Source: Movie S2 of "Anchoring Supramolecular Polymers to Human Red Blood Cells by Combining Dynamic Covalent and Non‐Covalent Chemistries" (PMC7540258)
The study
The authors make water-compatible benzene-1,3,5-tricarboxamide (BTA) polymers that assemble into one-dimensional fibres. Some monomers carry benzoxaborole, a boronic-acid-type group with affinity for sialic acid, a sugar on the red cell membrane. They mix the fibres with human red blood cells and image them by fluorescence microscopy.

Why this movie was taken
It is an in-situ, real-time recording by total internal reflection fluorescence (TIRF) microscopy, which mainly excites fluorescence close to the glass. In Movie S2 the fibres have a 1:9 ratio of benzoxaborole monomer to plain monomer (0.5:9.5 in Movie S1). For cell imaging the fibres are labelled with the dye Cy3 and incubated in phosphate buffered saline, pH 7.4. Single greyscale panel, 110 frames; no clock or scale bar is visible, and the frame interval is not stated.

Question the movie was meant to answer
How do the labelled fibres behave over time in relation to the red blood cells?

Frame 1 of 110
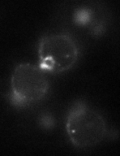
Human red blood cells are being filmed with synthetic fibres on their surfaces. A mature red cell has no nucleus and essentially no endocytosis. Its membrane, backed by a spectrin skeleton, carries a coat rich in sialic acid, about three quarters of it on glycophorin A [PMC5746815]. The BTA monomers stack into fibres through hydrogen bonds and hydrophobic packing, and they can exchange between fibres or rearrange within one. Each benzoxaborole should bind sialic acid weakly and reversibly, so firm attachment probably needs many contacts at once. The movie asks whether fibres stay put, move over the membrane or gather receptor-binding monomers where they touch it.

Binding is already under way. Only the fibres carry Cy3, yet three cells show faint rims and dim faces above background, suggesting a thin coat of fibres or freed monomer; nonspecific insertion of dye-bearing monomer into the lipid could look similar. The coat is uneven, with small puncta and brighter stretches of rim. The strongest signal is a compact ring where two cells meet, probably a curled fibre bundle or cluster, though a coated membrane bud is possible. It may bridge the cells, but one frame cannot show adhesion. The diffuse patches are out-of-focus fibre clusters: the paper's other file shows the same cells from 40 frames earlier, where these patches sharpen into compact clumps and a short rod, several of them against the cells. Excitation therefore reaches well beyond the thin layer expected of strict TIRF.

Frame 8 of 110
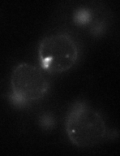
The bright fibre assembly is flexing and refolding while it stays held at one spot on the upper red cell's edge, which is what a flexible bundle attached at only some points would do. Its loop becomes a triangle, then a ring again, opens into two parallel strands, takes a Z shape and ends as a compact wedge. Such back-and-forth shape changes suggest thermal motion rather than steady growth or contraction; a loop tipping out of focus could also look like separate strands. A coated membrane bud now seems less likely, because it should keep a rounder outline. Bridging is also less convincing: the assembly ends against the upper cell, and neither cell is visibly pulled.

The two clearest puncta, one on the upper cell and one on the separate cell, barely move, consistent with tightly held short fibres or clusters. Rims, diffuse patches and empty background dim together while the bundle's brightest point stays near the top of the display range, so each frame appears scaled to that point; the dimming is not evidence of fibre release or Cy3 bleaching.

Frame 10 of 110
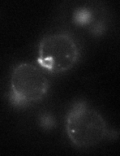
The fibre bundle is unfolding while part of it stays attached to the upper red cell. The compact wedge opens into a small loop, then into a wider triangle with a short arm reaching past the cell's rim. The loop's inner upper corner hardly moves while the rest swings, so this corner is probably an anchor where several benzoxaboroles hold sialic acid together, leaving the remaining fibre free to bend in the buffer. The larger outline needs no added monomer, since unfolding or tilting into the focal plane would suffice. The arm runs outward over the upper cell's rim without meeting the lower cell's outline, and neither cell is visibly pulled, so it gives no new support for bridging.

The two clearest puncta stay put, as firmly held fibres should. Rims and diffuse patches brighten again together with the background as the bundle's signal spreads out, which again fits display scaling and is not evidence of new binding.

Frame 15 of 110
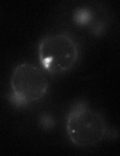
The fibre bundle has folded back into a compact clump without leaving the upper red cell. The arm reaching past the rim withdraws within one frame, the rest reopens as a rounded ring, and the ring then closes over the last two frames into a wedge much like the earlier one. This repeated opening and closing favours thermal bending of a tethered, flexible fibre over progressive wrapping or growth. The inner upper corner again hardly moves, strengthening the case for an anchor there, probably held by many benzoxaborole–sialic acid contacts. The arm's withdrawal leaves the lower cell undisturbed, so it had no lasting grip there.

The two clearest puncta stay in place, while fainter spots on the lower cell's rim come and go, perhaps short fibres that are loosely held or shifting in depth. Rims and diffuse patches dim as the bundle compacts, as they did before, so display scaling to its brightness is a likely cause, rather than fibre loss.

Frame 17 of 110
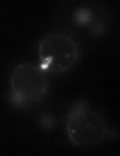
The tethered fibre bundle is shifting its folded part from the membrane side to its outer end, next to the gap between the two cells. At first most Cy3 signal sits in the upper part of the wedge. Over two frames that part loosens into a small, narrow loop, while the outer end becomes the brightest spot and moves slightly toward the lower cell. Slack fibre has probably piled up at the free end, although that end could simply have moved into sharper focus. The inner upper corner again stays put, as an anchor should.

The outer end now lies close to the lower cell's edge, so a touch is possible, but neither cell deforms or moves and bridging remains unproven. The two clearest puncta hold their places. Rims and diffuse patches dim together even as the bundle partly opens, so the dimming does not depend on overall compaction; scaling to the brightest spot still fits, and fibre loss need not be invoked.

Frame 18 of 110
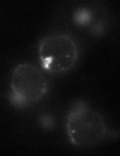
The tethered fibre bundle is swinging its outer end back from the lower red cell and folding up again against the upper one. Within one frame the large bright outer end shrinks to a narrow tip and shifts away from the gap, while the small loop nearer the anchor fills into a broad wedge. So quick a reversal suggests that the pile-up at the free end was a passing bend or tilt, not lasting accumulation of fibre or monomer. The lower cell stays put as the tip withdraws, so any touch made no lasting bond. The inner upper corner again holds its place, as do the clearest puncta.

Rims and diffuse patches brighten together now that the Cy3 signal is less concentrated in one spot, which again fits display scaling. One rim stretch on the separate cell also looks sharper and more continuous, possibly a fibre lying along the membrane, though a focus change could do the same.

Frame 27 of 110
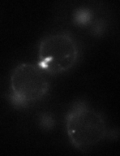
The fibre bundle opens and refolds several times, then throws most of its material outward while staying tied to the upper red cell. The wedge rounds into a ring, opens with an arm across the cell's rim, closes again and stretches into a narrow loop. Finally it becomes a slim strand running from the inner upper corner to a bright folded mass in the gap. That corner holds throughout, so the anchor survives each swing. Returning to similar shapes, without steady growth, still favours thermal bending. The mass now lies near the lower cell, but that cell does not move or deform, so bridging remains unproven.

On the separate cell, the bright rim stretch breaks into shifting spots and then fades, while the punctum beside it stays sharp and in place. A focus change alone now explains this less well. The rim probably carries a loosely held fibre that bends or slides, whereas the punctum is firmly bound. Display scaling may exaggerate the final dimming.

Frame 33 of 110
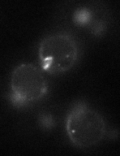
The fibre bundle draws its outer mass back from the gap while its inner upper corner stays fixed to the upper red cell. The mass first loosens, and a narrow loop opens between it and the anchor. The bundle then briefly regains almost its earlier strand-and-mass shape, folds into a wedge and ends as two bright strands joined by a dimmer limb. That limb probably belongs to the same fibre, lying out of focus or holding fewer overlapping strands. Returning to an old shape before leaving it again fits thermal bending around a lasting anchor. The lower cell stays put as the mass withdraws, so a strong bridge looks less likely.

On the separate cell, the rim signal breaks into spots and then returns as a smooth arc, so the earlier fading was not lasting fibre loss. On the lower cell, one rim spot appears for a single frame, probably a loosely held or passing fragment. The clearest puncta remain in place. The general brightening again fits display scaling.

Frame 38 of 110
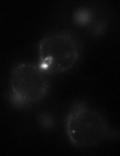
The tethered fibre bundle again gathers its Cy3 signal at its outer end, while its inner upper corner stays anchored to the upper red cell. It first curls into a hook, folds back toward two strands, then broadens as its inner limb bows outward. In the last frame the outer end abruptly becomes a compact bright mass nearer the gap, leaving a small dim loop at the anchor. Because this mass has formed and dispersed before, the free end probably tends to curl up or swing into focus; lasting recruitment of receptor-binding monomers is not needed to explain it. The lower cell neither moves nor deforms, so bridging remains unproven.

On the separate cell, the rim arc breaks into distinct spots and then partly smooths again, consistent with a loosely held fibre bending in depth, while its punctum stays fixed. A small spot on the lower cell's upper rim also holds its place, probably a bound fragment. The final general dimming again fits display scaling.

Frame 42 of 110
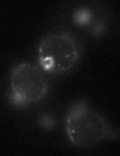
The fibre bundle unpacks its outer mass and reopens as a ring on the upper red cell, pulling back from the gap. The mass first spreads sideways, then compacts into an oblong while the limb linking it to the anchor nearly vanishes, probably by bending out of focus. Within one frame the limb returns and the mass loosens into a ring, which is more open and sits further inward by the end. Compact signal again turns into extended fibre, so bending and overlap explain it better than lasting monomer clustering.

The anchor now looks less like a point than a short stretch of fibre: the inner upper strand keeps its place and tilt throughout, as multivalent sialic acid binding could allow. The lower cell stays put as the mass withdraws, again arguing against a strong bridge.

On the upper cell's rim beside the bundle, a smooth stretch condenses into a spot, perhaps another loosely held fibre. The clearest puncta stay fixed, and the general brightening fits display scaling.

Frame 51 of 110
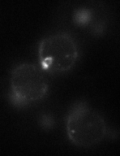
The fibre bundle keeps curling and uncurling around its anchored strand on the upper red cell, and its rings now look like a curled strand with a free outer end. The ring narrows to a hook with a bright tip, closes, then opens into a question-mark shape. Its outer limb extends, folds sideways toward the rim and finally curls back into a smaller ring. Meanwhile the inner upper strand keeps its place and tilt, supporting a short stretch held by many benzoxaborole–sialic acid contacts. A closed loop partly leaving focus remains possible. The lower cell does not respond to these swings, so there is still no evidence of bridging.

The spot on the upper cell's rim spreads back into a smooth stretch that runs down to the bundle, perhaps a membrane-lying part of the same fibre. Small spots on the lower cell's rim, one of them bright for only two frames, suggest loosely held or passing fragments. The two clearest puncta stay fixed.

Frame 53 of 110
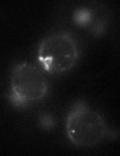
The fibre bundle closes into a nearly complete ring and then, within one frame, springs open into a three-armed shape, with its inner upper strand still fixed to the upper red cell. One arm ends in a bright knob at that cell's rim and another points toward the gap, while a dimmer limb from the inner corner makes a narrow triangle with it. A single curled strand with one free end now looks too simple: the fibre probably crosses itself, or several fibres are bundled together. The knob meets the rim stretch suspected of belonging to the same fibre, so this may be a second, looser contact, though one frame cannot show that it holds. The speed fits bending rather than monomer rearrangement.

On the lower cell, which does not move, a spot returns on the upper rim and a fine strand emerges over its diffuse patch, probably loosely held fibre coming into focus. The clearest puncta stay fixed; the general brightening again fits display scaling.

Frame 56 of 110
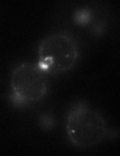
The fibre bundle gives up its three-armed shape within one frame and curls back into a ring over the next two, while its inner upper strand keeps its place and tilt on the upper red cell. The arms first separate into an inner and an outer strand, so their junction was probably fibres lying across each other, not a true branch. The knob disperses at once, leaving only a tapering tip lower on the cell's rim, so the possible second contact did not hold in place; only the inner strand behaves like a durable, multivalent attachment. The outer strand then bows into a hook and thickens into a compact mass by the gap, the same reversible folding as before.

When the knob goes, the rim stretch stays behind as a short rod, so it may be a separate membrane-lying fibre, although a faint trail still links it to the bundle. The lower cell stays put, its fine strand breaking into spots and fading. The clearest puncta hold their places, and the final dimming again accompanies compact signal.

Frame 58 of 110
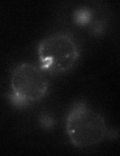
The fibre bundle unpacks its outer mass and opens into an S-shaped strand, while its inner upper part keeps its place on the upper red cell. The mass first shrinks to two small lobes, then thins into a limb that turns back toward the gap, leaving the ring open on its outer side. This again makes bending and overlap likelier than lasting monomer clustering.

The outer end of the anchored strand now runs almost without a break into the signal along the upper cell's rim. My last suggestion that the rim rod was a separate fibre therefore looks weaker: one long fibre may lie along the membrane, held by many benzoxaborole–sialic acid contacts, with its remainder loose and folding. Two touching fibres would look the same at this resolution.

The lower cell does not move as the bundle opens, and a spot reappears by its diffuse patch, probably loosely held fibre. The clearest puncta stay fixed, and the general brightening fits display scaling.

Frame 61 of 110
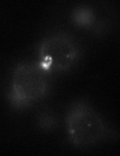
The fibre bundle curls its S-shape closed within one frame and then thickens into a bright mass beside the gap, joined by a curved limb to a small ring on the upper red cell. The anchor holds its place through another fold, but its short strand now resolves into two bright spots side by side. The signal along that cell's rim briefly sharpens into a smooth strand that passes outside the anchored strand toward the bundle's outer end, then fades. My reading that the rim signal continues the anchored strand is therefore less secure; it may instead be a neighbouring fibre or another part of the same coil.

The focal plane shifts in one step during this interval: rims and diffuse patches blur in all the cells, their outlines shrink, and the anchor sharpens. The plane is probably moving from near the cells' equators toward one pole. On the separate cell, a spot sharpens near the middle of the face in the same step as the rim punctum softens. A faint haze marked that exact place from the first frame, so this is almost certainly a fragment already bound near the pole, not a new landing. The lower cell does not move, so bridging remains unproven.

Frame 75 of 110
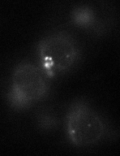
The fibre bundle on the upper red cell pays out a loose tail from its outer mass, and the tail swings through the gap while the inner part stays anchored. As the mass loosens, a dim limb emerges toward the lower cell, sweeps across to lie as a short rod by the upper cell's edge, then swings back and ends shorter and blurred. At its longest the bundle reaches nearly half a cell diameter from the anchor. This reversal fits thermal motion of a flexible end. Its dimness suggests fewer overlapping fibres, or a position out of focus. The rod briefly looks separate, but its return suggests it stayed tethered. It passes close to both membranes without lasting capture, so proximity alone does not ensure multivalent binding.

The anchor now appears mostly as two steady bright spots, possibly neighbouring contacts or strands curving through the focal plane; the focus here suits the anchor better than the rims.

On the separate cell, the face spot stays put, as a bound fragment would. The rim punctum also keeps its place but remains softer than before the focus shift, so both fragments persist at different depths and neither shows a landing.

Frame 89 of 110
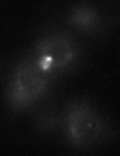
The fibre bundle takes up its loose tail and keeps refolding below its fixed anchor on the upper red cell. The tail is soon lost from view, probably folded into the bundle or bent out of focus, and the free part opens into a hook. It then narrows into a slanted rod and reopens as a hook-shaped, incomplete ring. The anchor's paired bright spots hold their position until the last frame, so they behave like a durable, probably multivalent, attachment, while the rest bends thermally. A straight streak also stands out along the upper cell's rim, running down to the bundle, probably a membrane-lying fibre or part of the same one. The neighbouring lower cell shows no response.

The final compact wedge is not clear evidence of folding, because focus shifts again in that single frame: the paired spots merge, the upper cell's punctum spreads into a faint disc and the cell outlines blur and shrink further. On the separate cell, the rim punctum fades into haze while the face spot stays distinct, so the two fragments sit at different heights on the membrane, the face spot nearer the pole.

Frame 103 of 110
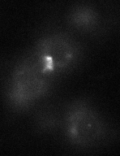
The fibre bundle keeps swinging and refolding beneath its anchor on the upper red cell, so the firm attachment outlasts the motion of the loose part. The free part narrows into a slanted rod pointing at the gap, then reopens into a small hooked ring with a dim arm trailing outward. It spreads into a tent shape with a short inner arm, becomes a rod again, then swings inward and ends in a small forked foot. Returning to the rod and to a ring fits thermal bending; the fork probably reflects crossing strands rather than a branched polymer. The reopened ring argues against progressive tangling or binding of the loose part, although no long tail reappears.

The anchor stays a short bright bar because focus has not returned: its two spots merged in the same step that blurred the upper cell's punctum, and both stay blurred. Crisp rods only show that the free part lies nearer the focal plane. The separate cell's face spot stays fixed and distinct, while its rim punctum remains as a broad haze in place, out of focus rather than detached. The lower cell still shows no response.

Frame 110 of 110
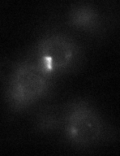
The fibre bundle ends the movie still tethered to the upper red cell, its short bright anchor bar holding position while the free part swings and bends beneath it. The forked foot merges into a straight rod, which tilts toward the lower cell, then bows the opposite way as a dim side arm reaches toward that cell. The arm fades into haze and is lost as the rod re-forms. This reversal again fits thermal bending. The arm's brief return shows that some fibre remains loose, further weakening the idea of progressive binding or tangling, although no wide ring reopens. The lower cell does not visibly respond.

The upper cell's punctum and the separate cell's face spot also stay in place, changing mainly in brightness and sharpness. Overall, local attachment outlasts rapid fibre motion, as many weak benzoxaborole–sialic acid contacts could allow. However, this movie alone cannot establish that chemistry, or show receptor-binding monomers gathering at contacts, because Cy3 does not distinguish bound from unbound benzoxaborole.

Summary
Cy3-labelled BTA fibres sit on human red cells, where their benzoxaborole groups should bind membrane sialic acid weakly and reversibly, so that many contacts together could hold a fibre firmly. The interval is not stated, so times are frame numbers. From frame 1, three cells show faint rims and a few puncta, and one large bundle lies on the upper cell beside the lower one. The bundle never leaves. Its inner upper part shifts by only about 2% of a cell diameter over the whole movie while the rest swings and refolds: ring (1), wedge (18), ring again (42), three arms (53), a mass joined to a small ring (61), a loose tail (66–76) reaching nearly half a cell diameter, a small hooked ring (92) and a tilting rod (103–110). Shapes recur, and total bundle signal relative to the cell's face does not grow, which favours thermal bending of a tethered, flexible bundle. The clearest puncta stay in place. The lower cell shows no pull or deformation, even when fibre comes close. General brightness changes come from display scaling to the brightest point in each frame. Focus steps at frames 60 and 89, probably from near the cells' equators toward one pole, blur the rims and shrink the outlines, so their fading does not show fibre loss.

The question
The movie answers the question partly. It shows clearly that labelled fibre stays with the red cells: the large bundle keeps one local attachment from frame 1 to 110 while its free part moves, best seen by comparing frames 1, 18, 42, 61, 92 and 110. Smaller puncta also persist. The loose tail (66–76) passes both membranes without lasting capture, and bridging is not demonstrated. Partial attachment of this kind is also reported for benzoxaborole BTA fibres on sialic acid bilayers [PMC12452917]. The movie itself does not show that benzoxaborole or sialic acid causes the attachment, because there is no plain-BTA or sialidase control. Nor can Cy3 show whether benzoxaborole monomers gather at contacts. Speeds and binding lifetimes cannot be given without a frame interval. The paper's other file is the same recording: its frames 41–112 match frames 1–72 here. The two files are therefore neither independent repeats nor a comparison of benzoxaborole contents, and which composition is shown is uncertain.

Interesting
1. The anchor does not visibly drift across the membrane. Glycophorin A carries about three quarters of the membrane's sialic acid but is thought not to be tied to the skeleton, unlike glycophorins C and D [PMC5746815]. Skeleton linkage of the main sialic acid carrier therefore may not explain the immobility; many receptors held at once, other sialylated proteins, or pinning to the glass could. I am confident of the immobility, unsure of the cause. Sialidase treatment, labelled glycophorin and imaging of detached or moved cells would separate these.

2. Fibre loading is very uneven: one cell carries the large mobile bundle, and the others faint rims, spots and diffuse patches. In the other file's earlier frames these patches sharpen into compact clumps and a short rod, several of them against cells, so uneven clustering is not confined to the upper cell. The clusters may have formed in solution before landing, or grown at favourable sites; their origin predates both files. Filming from fibre addition, with sialic acid labelled, would test this. Photobleaching recovery could show whether the faint rims are fibres or mobile inserted monomer.

3. The separate cell's face spot sharpens at frame 60 exactly as the cell outlines shrink and the rim punctum softens, and a faint haze marks the same place from frame 1. It is therefore almost certainly a fragment already bound near the pole, coming into focus, not a landing. Sharp structures at clearly different depths also mean that illumination reaches beyond a thin TIRF layer, so a strand that dims may have bent out of focus. Confidence is high for the focus change, moderate for the cell geometry; focal stacks would settle it.

